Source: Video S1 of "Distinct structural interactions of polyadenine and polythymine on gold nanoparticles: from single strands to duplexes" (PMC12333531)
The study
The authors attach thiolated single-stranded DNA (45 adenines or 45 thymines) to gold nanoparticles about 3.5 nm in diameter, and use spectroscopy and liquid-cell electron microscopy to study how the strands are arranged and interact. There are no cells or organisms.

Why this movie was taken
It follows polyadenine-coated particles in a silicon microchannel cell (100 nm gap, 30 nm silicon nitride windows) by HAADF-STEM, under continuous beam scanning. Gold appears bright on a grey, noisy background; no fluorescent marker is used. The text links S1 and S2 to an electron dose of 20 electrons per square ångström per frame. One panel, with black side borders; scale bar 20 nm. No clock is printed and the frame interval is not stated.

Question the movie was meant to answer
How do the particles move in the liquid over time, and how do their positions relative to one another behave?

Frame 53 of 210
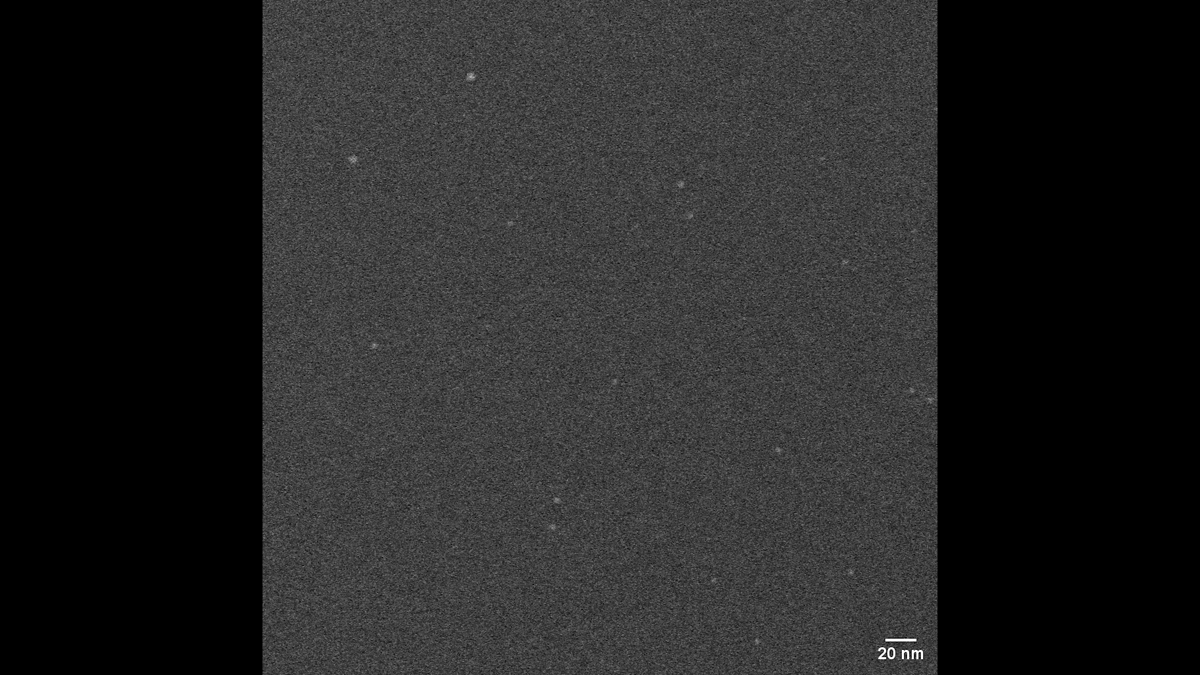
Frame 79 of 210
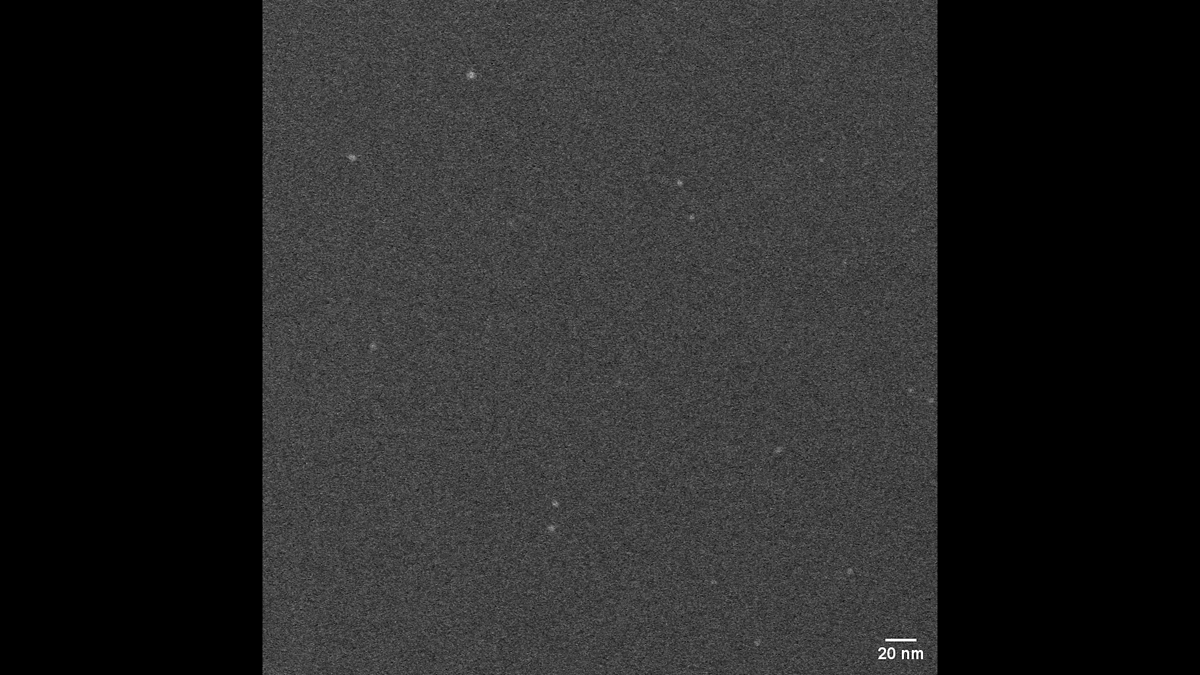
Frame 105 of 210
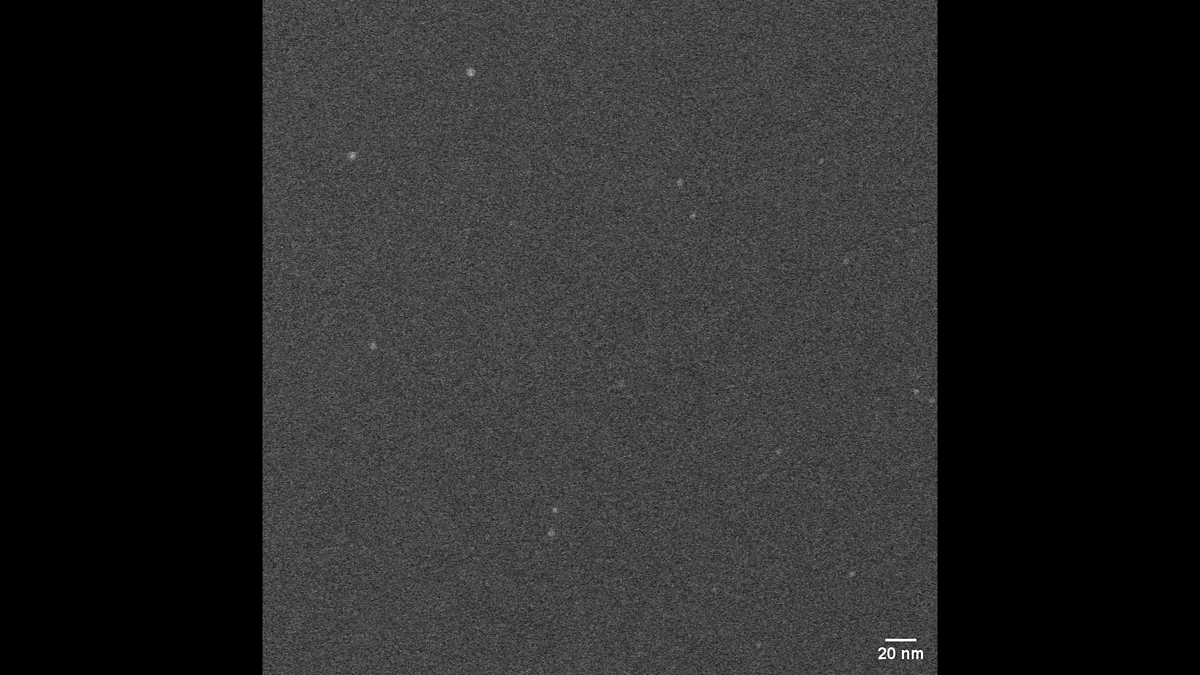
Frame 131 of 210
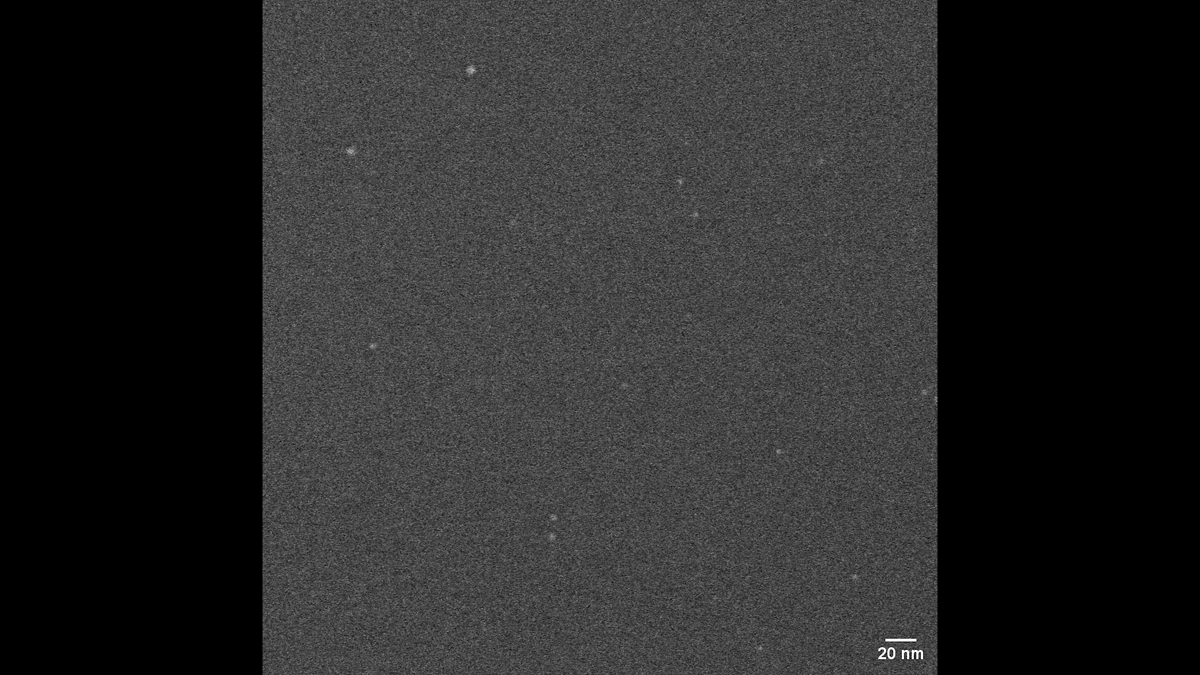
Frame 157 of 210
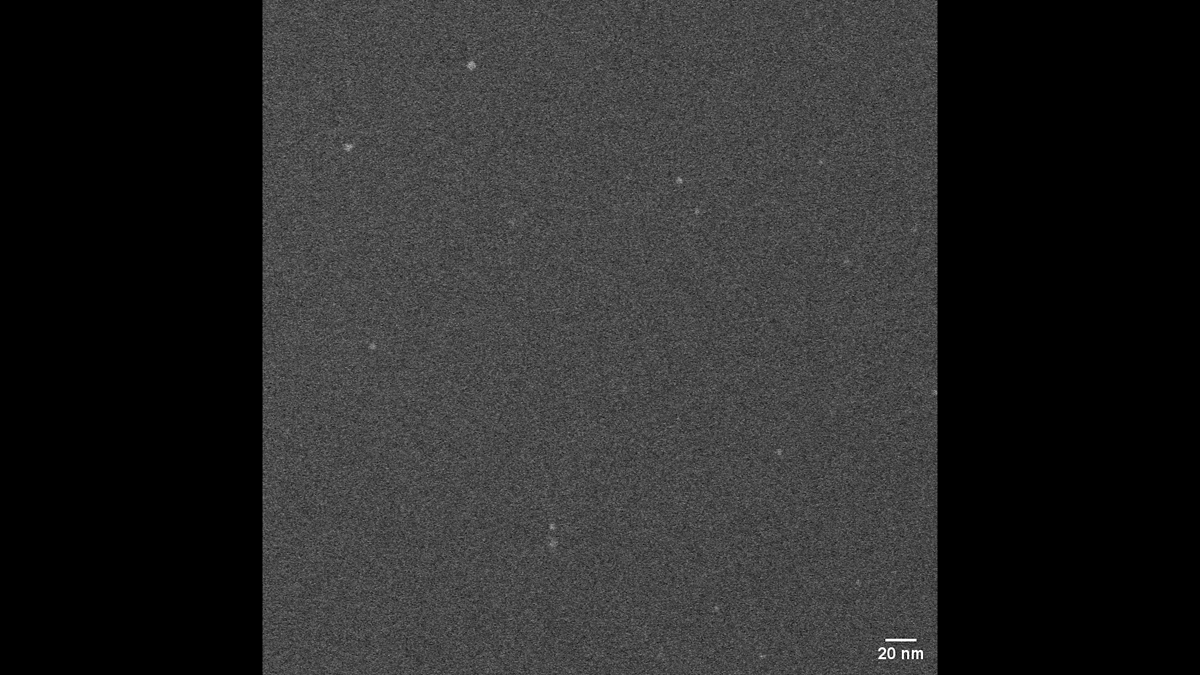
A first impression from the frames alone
Mobile cores spread by about 15 percent through a rigid constellation of fixed cores, too much for stretching windows. Seen: at least six cores (one at middle left, one at middle right, several faint ones in the upper half, and nearly the fixed partner of the widest pair) keep their mutual positions within about 1-2 nm. Other cores lying between them move outward. The brightest top core and the trailing core of the lower pair separate from about 270 to about 315 nm, while a fixed couple of similar span changes by about 1 percent. Inference: the fixed cores exclude a magnification or scan-calibration change. A brittle silicon nitride window could not strain by this much, so bulging cannot by itself carry adhered particles outward. The mobile cores must slide, or ride in a soft or viscous layer over a window.

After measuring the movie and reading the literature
Some gold particles slide outward past stationary neighbours
In one recording, 10 of 17 tracked DNA-coated gold particles crept 4-30 nanometres, mostly outward from near the image centre, while the 7 others stayed within 3 nanometres of their places, so the image itself was not simply being stretched.

The first reader's observation holds in this movie; what holds or pushes the particles was not tested. Height in the cell, markers on each window, and the effect of switching off the beam would be needed and are not available.

The movie has 104 different images, each shown twice. I compared 17 gold cores. Seven keep their mutual positions: scale +0.36%, residual 1.6 nm. Ten move 4 to 30 nm past them. The brightest top core and the trailing core of the lower pair separate from 288 to 330 nm, or 14.6%, while five slow couples change by -0.1 to +1.2%. Jitter is under 0.1 nm.

The ten moving cores point away from a place 26 nm from the centre of the field; none of 500 shuffles did as well. Nine of ten move outward on both axes. A beam cause is likely but inferred.

How far a core moves is individual: one that moves 1.8 nm lies 98 nm from one that moves 30 nm. One affine field leaves 6.8 nm rms, a quadratic one 5.3 nm. That excludes magnification change, as the reader argued. That silicon nitride cannot stretch by 15% is established knowledge, not measured here.

Several results limit the reader's picture. Displacements run continuously from 0.3 to 30 nm, and the split into two groups was made after seeing them. Two affine groups fit no better than random splits, so two windows moving as sheets is not supported. Core width does not reveal height.

The full pattern repeats in neither of two other movies. The second polyA movie continues on the same field. In its first 20 images the slow cores stay within 3.3 nm while 5 of 7 trackable moving cores go further, up to 14 nm, but sideways rather than outward. Later the whole field contracts and the slow set is distorted. The other movie, probably polyT, spreads by 2% early and then contracts; no rigid set was shown there. Slip past held cores is thus seen twice in one field, outward spread through them only once.

The paper plots these tracks in Fig. 3a but says dimers move as stable units. Here the lower pair closes from 19 to 9 nm; uneven slip could produce this, though attraction is not excluded. Fixed beside mobile gold is known (PMC3502471), as is charge-driven stick-slip motion. I class this as a new case of a known kind.

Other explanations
1. Magnification, scan calibration or smooth scan distortion: about 2%. Slow group scale +0.36%; one affine field leaves 6.8 nm rms (leave-one-out 8.2), a quadratic field 5.3 (leave-one-out 7.9), against tracking jitter below 0.1 nm.
2. Two coherent sheets, one per window: about 10%. For: 7 of 17 cores are near-rigid. Against: the 10 moving cores are not one affine field (6.9 nm rms, leave-one-out 10.1) and this split fits no better than random splits (13% of 5,000 do as well). The failed fit does not exclude moving cores slipping on a second window.
3. Window stretching carrying glued cores: about 3%. 10-15% strain is implausible for silicon nitride (established knowledge, not measured) and motion is not smooth between neighbours. Bulging might still drive liquid flow.
4. Depth-dependent shear in one soft layer, slow cores at the window: about 35%, contained within the best explanation; it could explain why the same cores follow outward and then sideways motion, but height was not measured.
5. DNA linkage causing the spread: about 5%. P-Q closes 19 to 9 nm, while both travel outward by different amounts; A-B goes 20.6 to 23.9 to 22.1 nm. Attraction within the P-Q pair in addition to slip is not excluded.

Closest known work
Nearest opened: PMC3502471 (passages): 5 nm gold in a silicon nitride wet cell; some particles stay fixed, apparently attached to the window, others are slowed near it, and overlapping ones in different planes move apart. Same: fixed beside mobile gold. Left as new: directed outward creep of 10 of 17 cores through 7 near-rigid ones, measured here in one movie.
PMC11962711 (passages): review; membrane charging drives electrophoresis and stick-slip motion. Same: possible driver. Differs: no displacement field compared in the passages read.
PMC13235647 (passages): gold nanorods near silicon nitride switch between mobile and immobile states with binding sites and salt. Differs: anomalous diffusion, not directed spread.
PMC8023318 (passages): trapping and charging artefacts in liquid-cell motion. Differs in the same way.
PMC3305795 (White et al.): perhaps nearest by title, not available, so not tested.

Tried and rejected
One affine or quadratic field (poor fit). Two-sheet model (no better than random splits). A four-core 'rigid' set from a free-scale search at tight tolerance (scale 1.011), replaced by the 7 slow cores. Core width as depth marker (p = 0.10). Radial test in s003 (negative for the 7 moving cores; the all-core version there returned no value because one core has zero displacement by construction, so it is not used). My first draft said the spread simply stops in s003 and both movies only contract; the early images corrected this. P and Q are merged in s003 and counted as one; some late s004 tracks jump or merge and are used only qualitatively. Checks failed and were rerun; one s004 seed was misplaced in a check and corrected in a check.

